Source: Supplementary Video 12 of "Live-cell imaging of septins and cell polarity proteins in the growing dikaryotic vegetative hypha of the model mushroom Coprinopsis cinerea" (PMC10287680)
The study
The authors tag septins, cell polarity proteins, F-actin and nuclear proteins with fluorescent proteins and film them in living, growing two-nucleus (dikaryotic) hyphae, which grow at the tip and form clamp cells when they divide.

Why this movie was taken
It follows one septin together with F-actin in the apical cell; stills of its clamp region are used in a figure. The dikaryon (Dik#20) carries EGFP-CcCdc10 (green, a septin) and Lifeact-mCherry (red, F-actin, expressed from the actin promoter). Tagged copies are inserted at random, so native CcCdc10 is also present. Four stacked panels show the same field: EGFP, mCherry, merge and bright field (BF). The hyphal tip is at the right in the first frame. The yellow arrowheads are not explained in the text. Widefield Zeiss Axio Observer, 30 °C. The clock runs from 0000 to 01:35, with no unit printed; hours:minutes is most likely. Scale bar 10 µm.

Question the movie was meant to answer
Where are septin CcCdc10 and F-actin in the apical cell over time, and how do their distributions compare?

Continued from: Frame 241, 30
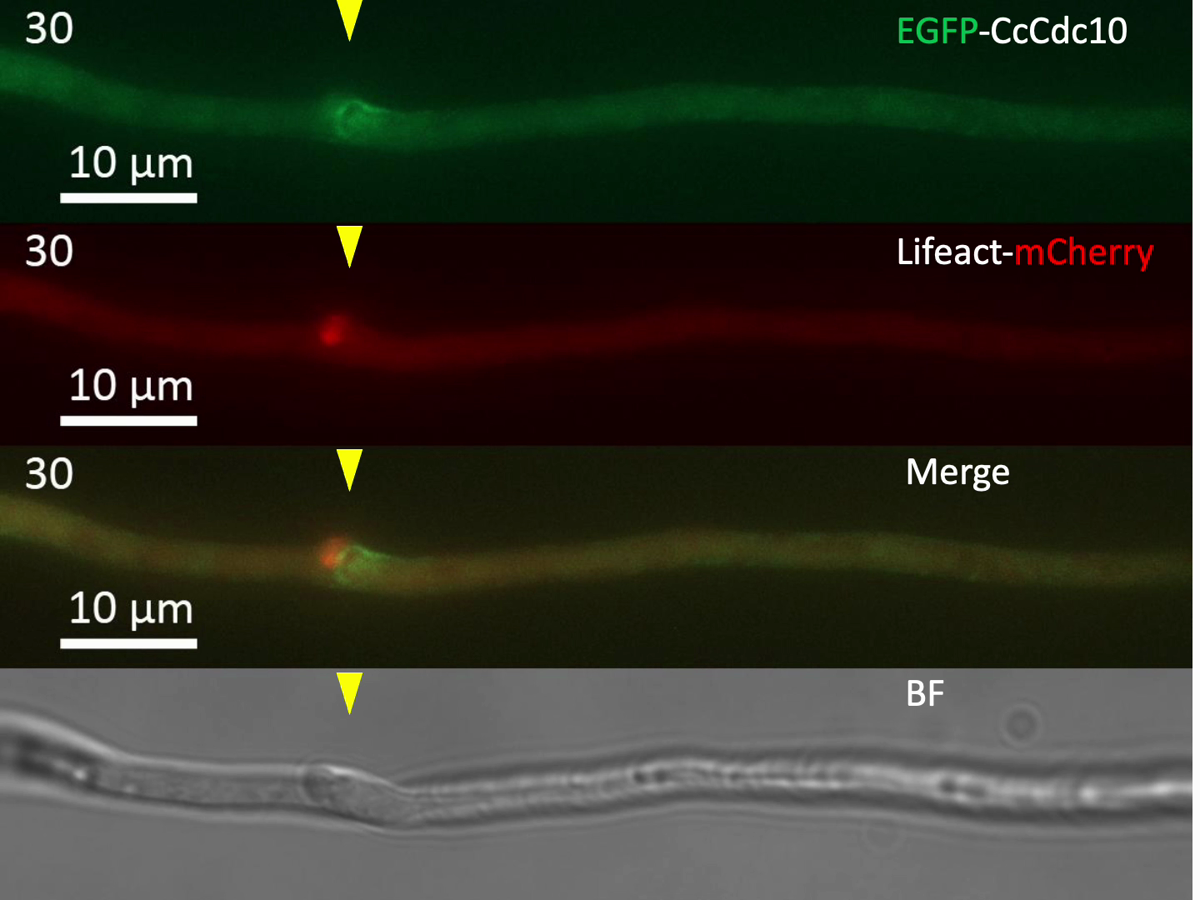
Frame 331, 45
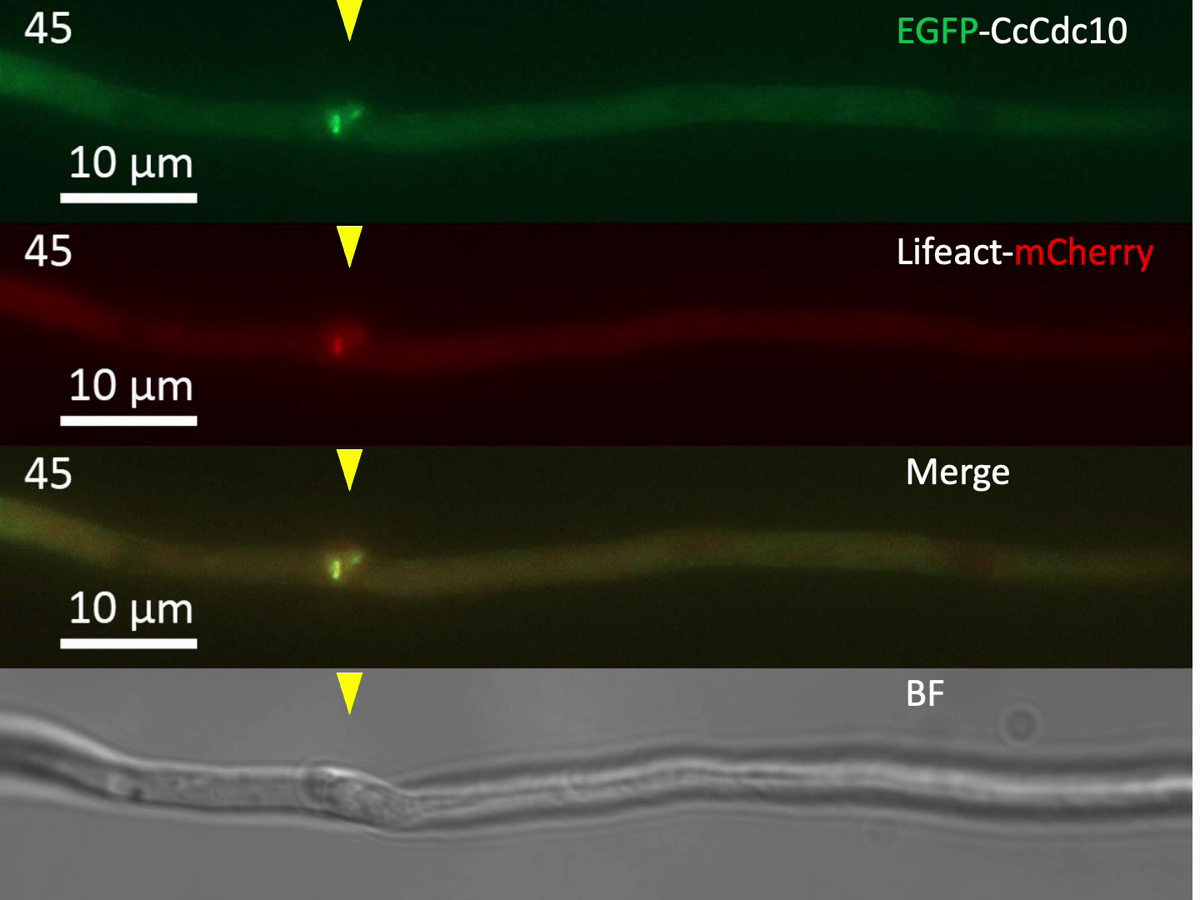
The cell is now dividing: it assembles two rings containing F-actin and septin, one across the main hypha and one across the clamp's neck, and both then narrow. By 35 Lifeact-mCherry has left the clamp's growing end and joined EGFP-CcCdc10 in a transverse band seen edge-on beside the arrowhead and a tilted oval just tipward. The earlier separation of actin cap and septin base thus gives way to close overlap. The main ring narrows from about 3 to 1.5 µm, mostly after 40, while the clamp ring shrinks to a short streak. Lifeact dims by about a third in the main ring while septin brightens there, so actin probably starts to disassemble as constriction proceeds, and septin concentrates where new wall is presumably being laid. Myosin is unlabelled, and no complete septum or clamp fusion is resolved.

At the same time two septin-poor, Lifeact-retaining zones travel through the new apical cell. They are faint at 35, about 12 and 39 µm tipward of the arrowhead, then lie near 22 and 48 µm at 40 and 26 and 46 µm at 45. These are probably daughter nuclei leaving mitosis at about 2 µm per minute, with septin exclusion restored as their envelopes reseal; in *Schizophyllum*, too, nuclei move fast and along microtubules at telophase (PMC8950801). In the histone-labelled dikaryon two daughters move tipward, one moves back and one stays in the clamp; here I cannot place the last two reliably.

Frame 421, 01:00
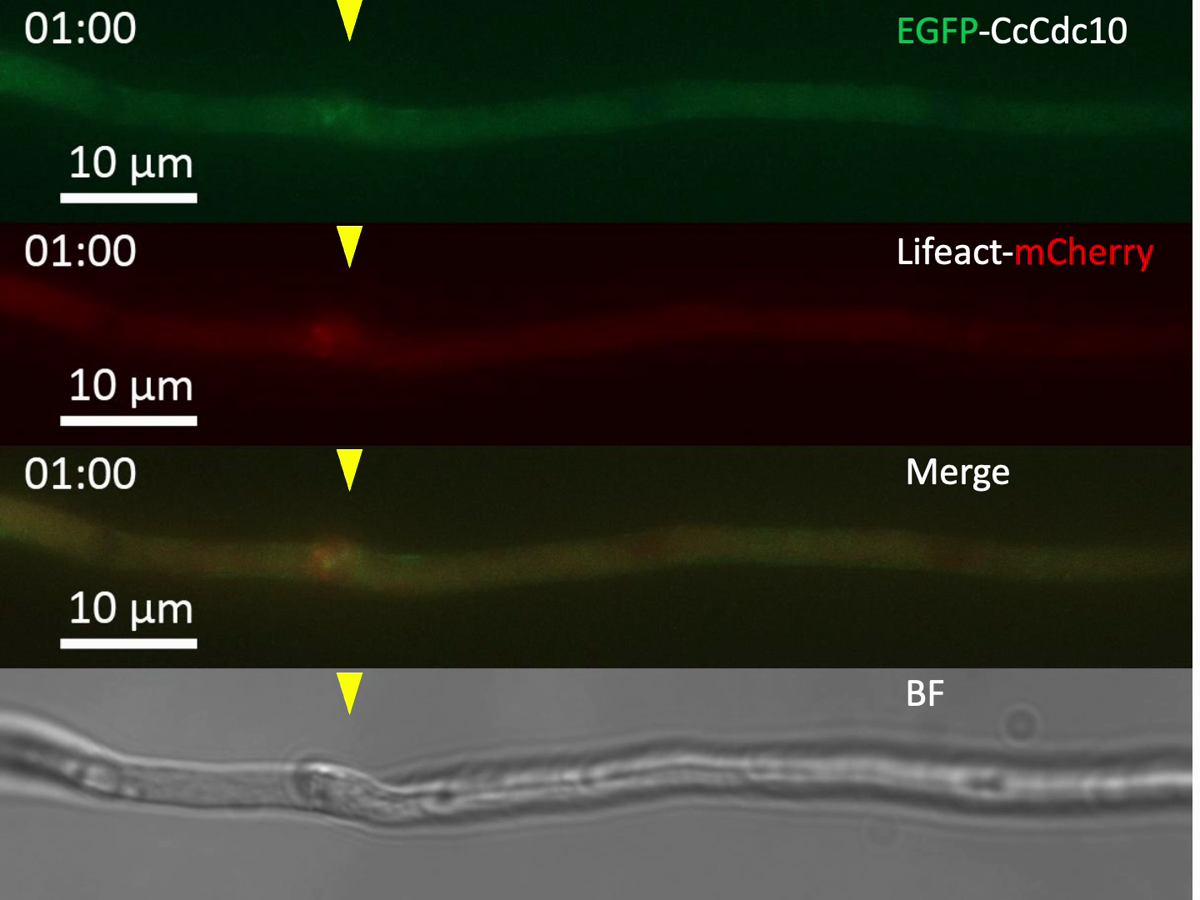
The cell is finishing cytokinesis by taking its division machinery apart. At 50 the main ring is still a short bar of EGFP-CcCdc10 with some Lifeact-mCherry, and the clamp-neck streak is already weaker. By 55 only a small septin spot remains, and by 01:00 faint traces. The surrounding cytoplasm hardly dims, so bleaching alone is unlikely. Septin therefore outlasts most of the ring actin only briefly, probably disassembling once septal wall is in place, although no finished septum is resolved.

As the bar disappears, Lifeact-mCherry stays enriched through the clamp, already as a rounded haze at 50, and by 01:00 is strongest toward its rear-facing end, where septin is weak. A nucleus held in the clamp could contribute to the septin-poor haze, but the presumed apical nuclei hold no more Lifeact than the cytoplasm around them, so the excess is more likely F-actin. It may be preparing fusion with the subapical cell, which is not visible.

The two presumed apical nuclei stop their tipward run and drift back: the rear one returns from about 26 to 22 µm tipward of the arrowhead, and the leading one from about 46 to 44 µm. A gap about 17 µm behind the arrowhead is dim in both channels and is more likely a vacuole.

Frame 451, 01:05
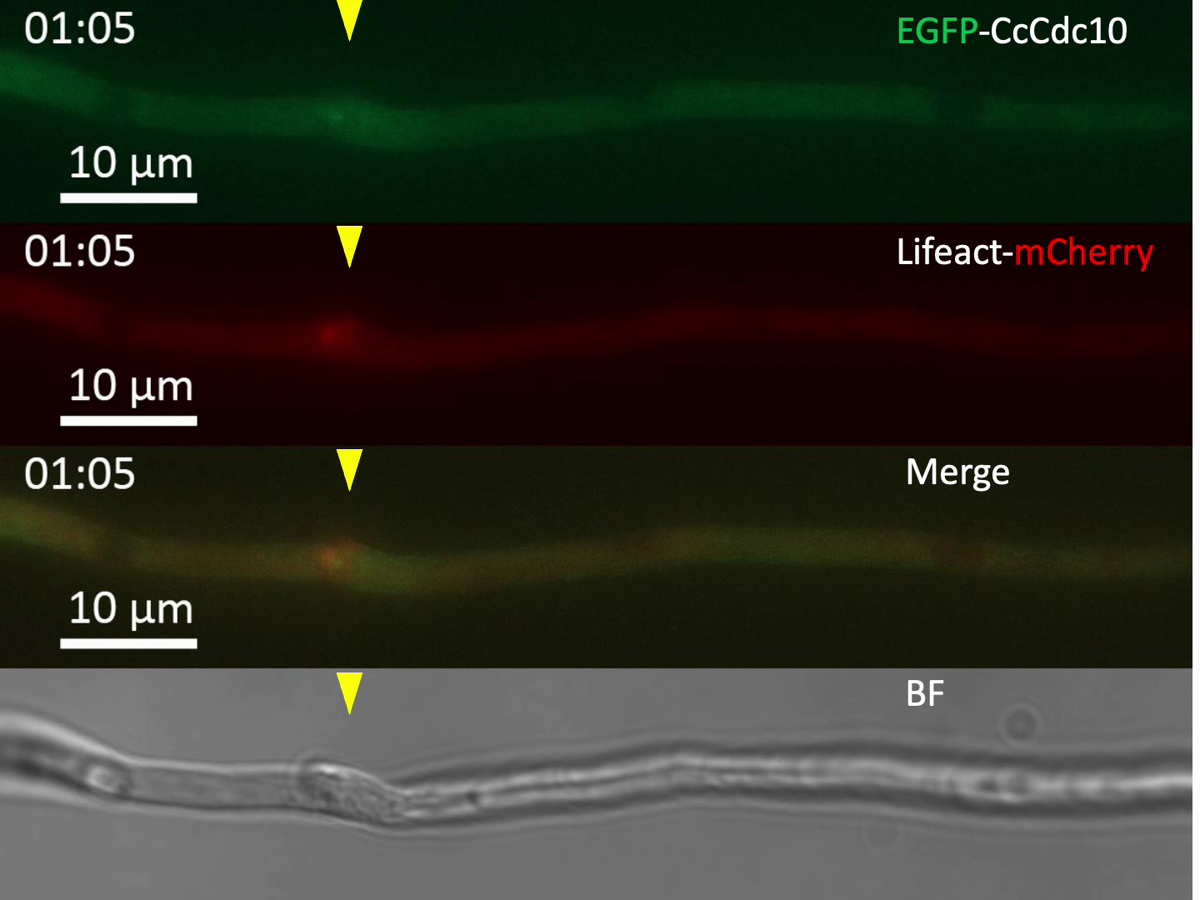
The clamp may be preparing to fuse with the subapical cell, with F-actin tightening inside it as the last septin disperses. Lifeact-mCherry, patchy and about 3 µm across at 01:00, is now a slightly more compact and brighter spot, about 2.5 µm across, near the clamp's rear-facing end. It stands well above the nearby cytoplasm, which a nucleus alone should not, so this favours F-actin; the change is small, and a focus shift could contribute. EGFP-CcCdc10 keeps only a weak spot on the tipward flank of the actin, while its diffuse signal is slightly stronger just tipward of the clamp, perhaps from released subunits. The clamp's outline has barely changed and fusion is not visible.

In the new apical cell, the presumed nuclei hold roughly 22 and 44 µm tipward of the arrowhead, so the rear one's backward drift has paused. The leading one excludes septin more clearly, consistent with a sealed envelope after mitosis. Behind the clamp, the gap dim in both channels coincides with a smooth oval body in bright field, strengthening the vacuole reading.

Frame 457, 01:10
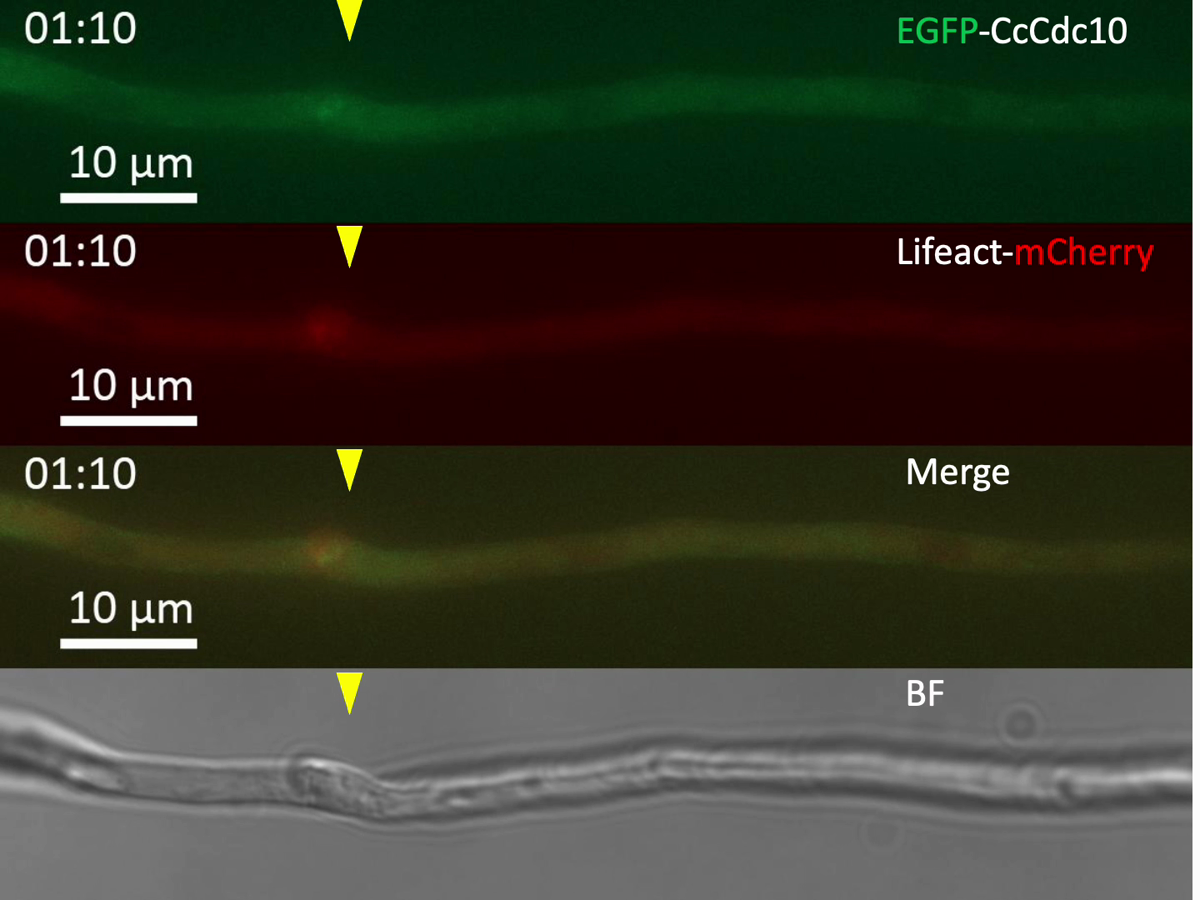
The clamp appears to be holding its late state, with no sign yet that it has opened into the subapical cell. The Lifeact-mCherry spot and the weak EGFP-CcCdc10 spot moved about 1 µm rearward, but so did the clamp outline and a bend in the apical cell, so the hypha shifted as a whole rather than the clamp growing. F-actin keeps nearly the same size and contrast and still borders the small septin focus, which weakens my earlier suggestion of progressive focusing before fusion. The background steps up in both channels here, so absolute brightness cannot be compared across this interval. Residual septin may mark a late wall-remodelling site or simply the last of the neck ring.

Relative to the clamp, the rear presumed nucleus of the apical cell has slipped about 3–4 µm back, while the leading one stays near 43–45 µm. Such unequal movement again suggests separate positioning, probably by microtubule motors. Behind the clamp, the presumed vacuole's dim gap has largely disappeared and its bright-field body is less rounded; it probably moved or changed shape, though focus may contribute.

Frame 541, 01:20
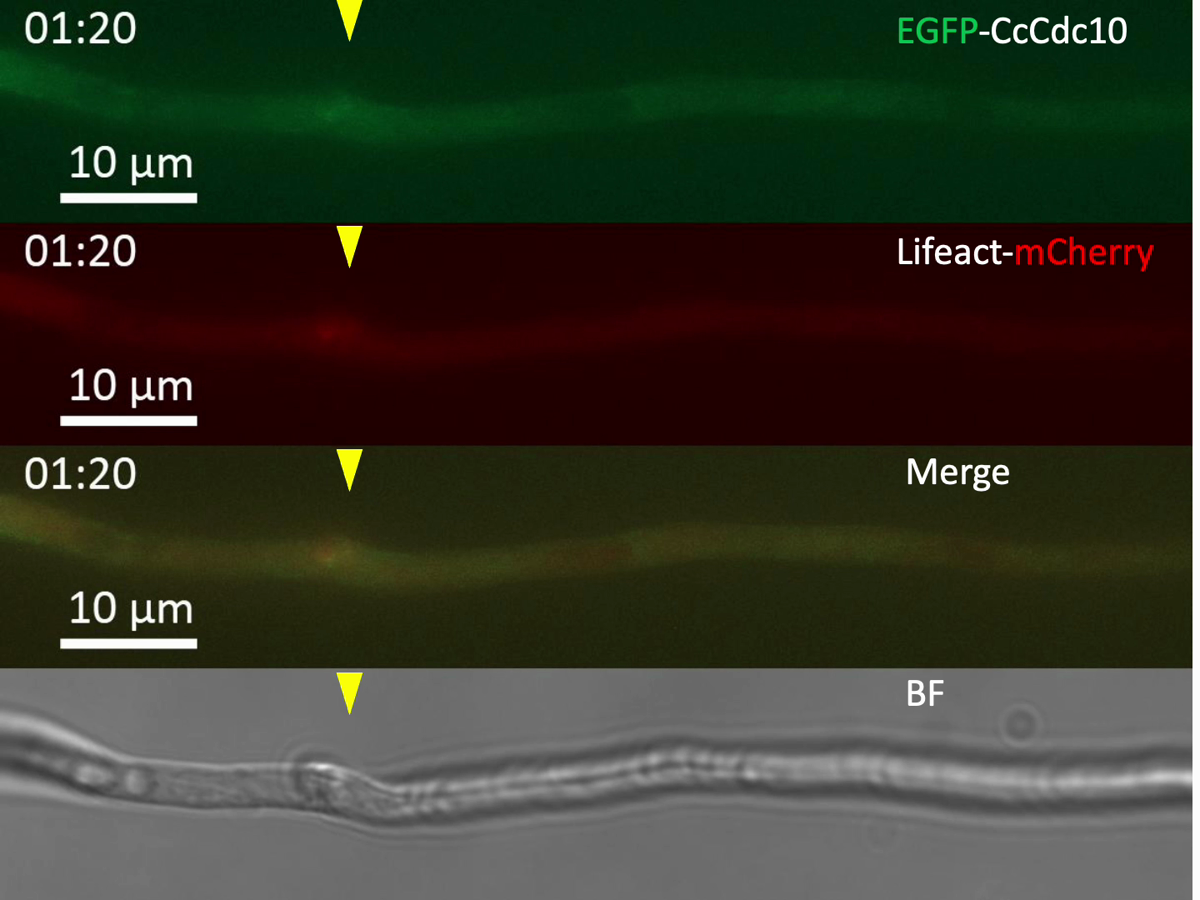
The clamp keeps its F-actin focus, which becomes smaller but is not yet lost. The Lifeact-mCherry spot shrinks by about a quarter in area through 01:15 and 01:20, yet it still stands about 2.4 times above the neighbouring cytoplasm, as it did at 01:10; its slight dimming matches that of the whole hypha, so bleaching explains it. EGFP-CcCdc10 keeps a faint focus beside it, now overlapping it more than bordering it. The clamp outline hardly changes, so growth there has probably ended. The persistent spot fits a site still remodelling wall or membrane, but no opening and no nucleus passing into the subapical cell is visible.

In the new apical cell, the rear presumed nucleus wanders, moving 2–3 µm tipward by 01:15 and then partly back, with a septin-poor zone about 6 µm long at 01:20. The leading one creeps 1–2 µm tipward. The pair therefore stays widely spaced.

Behind the clamp, the presumed vacuole's single elongated body gives way to two rounded ones about 3–4 µm apart at 01:20. The vacuole may have split, or a second one may have moved into focus.

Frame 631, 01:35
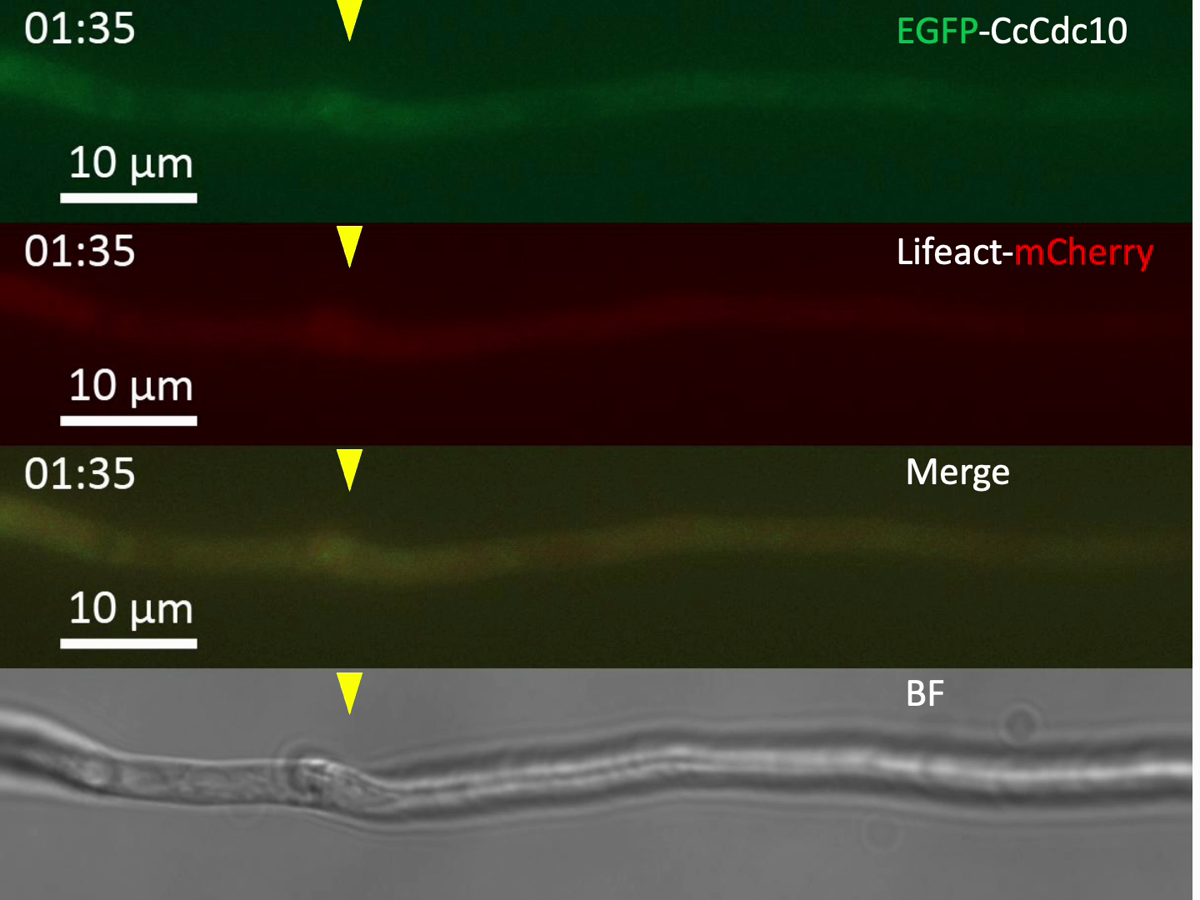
The clamp now loses its distinct F-actin assembly. The compact Lifeact-mCherry spot falls in one step between 01:20 and 01:25, from about 2.4 to 1.7 times the neighbouring cytoplasm, and by 01:35 only a diffuse excess of about 1.5 times remains. The cytoplasm dims far less than the spot, while the weak EGFP-CcCdc10 focus and the clamp's outline stay nearly as they were, so bleaching or focus drift is unlikely to be the main cause. EGFP-CcCdc10 keeps a slightly stronger diffuse signal just tipward, and no new septin structure has formed. Actin that disassembles this late would fit completed clamp fusion, but that remains unproven without a visible opening or nuclear transfer.

In the new apical cell, the presumed nuclei move apart. The rear one slips about 3 µm toward the clamp, mostly by 01:30, and the leading one moves about 2–3 µm tipward, mostly by 01:25; both then hold. Both zones are faint, so this widening is tentative.

The two presumed vacuoles behind the clamp give way to one prominent body, weakening the idea of a lasting split; fusion, movement or focus could explain it.

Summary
A dikaryotic hypha grows at its tip, and at division it builds a backward-curving clamp so that both daughter cells keep both nuclear types. From 0000 to 05 the apex advanced about 3.5 µm (0.7 µm per minute), carrying its F-actin cap and the CcCdc10 collar behind it. By 15, two septin-poor zones, probably the nuclei, had drawn closer, and at 20 and 25 they flanked the future clamp. At 20 the cell set up a second polarity site on its side wall, with an F-actin patch and more widely spread septin. By 30 this was a clamp bulge, with actin at its rear-facing end and septin toward its base, and the septin-poor zones had faded. From 35 to 45 both markers joined in rings across the main hypha and the clamp neck, which narrowed, while two septin-poor zones travelled tipward through the new apical cell. The rings were largely gone by 01:00. F-actin stayed enriched in the clamp, as a compact spot from 01:05 to 01:20, and dropped at 01:25. These steps fit polarized growth, mitosis, cytokinesis and then probably clamp fusion. Septum completion, fusion and nuclear transfer were not resolved, and no nuclear marker was present.

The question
The movie answers this partly: clearly for the clamp, briefly for the main tip, which leaves the field by 10. At growing ends the two markers largely separate: F-actin fills the apical dome with a CcCdc10 collar behind it (0000, 05), and it caps the clamp while septin forms an arc toward the base (30). At clamp initiation (20, 25) and in the division rings (35–50) they overlap, with septin slightly outlasting actin. Afterwards F-actin dominates the clamp beside a small septin focus (01:05–01:20), then becomes mostly diffuse (01:25–01:35). Widefield blur, dimming, a background step at 01:10 and the additional native CcCdc10 limit conclusions about fine overlap and absolute amounts.

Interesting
First, presumed nuclei exclude EGFP-CcCdc10 up to 25, are not distinct at 30, and reappear by 35–40 as two fast-moving daughters. This could report a nuclear envelope that becomes permeable during mitosis; in the study's histone-labelled dikaryon, tagged SUMO2 also leaves both nuclei as they divide. Confidence is moderate, because focus, nuclear condensation and the 5-minute interval also matter. Filming a histone marker with tagged CcCdc10 and a nuclear-import reporter would test it.

Second, septin lines extend along the cortex beyond the actin patch at 20 and 25, beside the two presumed nuclei, then fade as a wider arc forms by 30. Septin may be gathered from these lines into the clamp base, or disassemble and reassemble there. The sequence is fairly secure; the mechanism is not. Photoconverting tagged septin in the lines, and disrupting actin, could separate these.

Third, F-actin stays focused in the clamp for about 20 minutes after the division rings are nearly gone, then drops within 5 minutes. It may drive fusion with the subapical cell. Confidence in the focus and its loss is moderate, in its role low. Membrane and nuclear markers, with actin inhibition timed after cytokinesis, would test this.

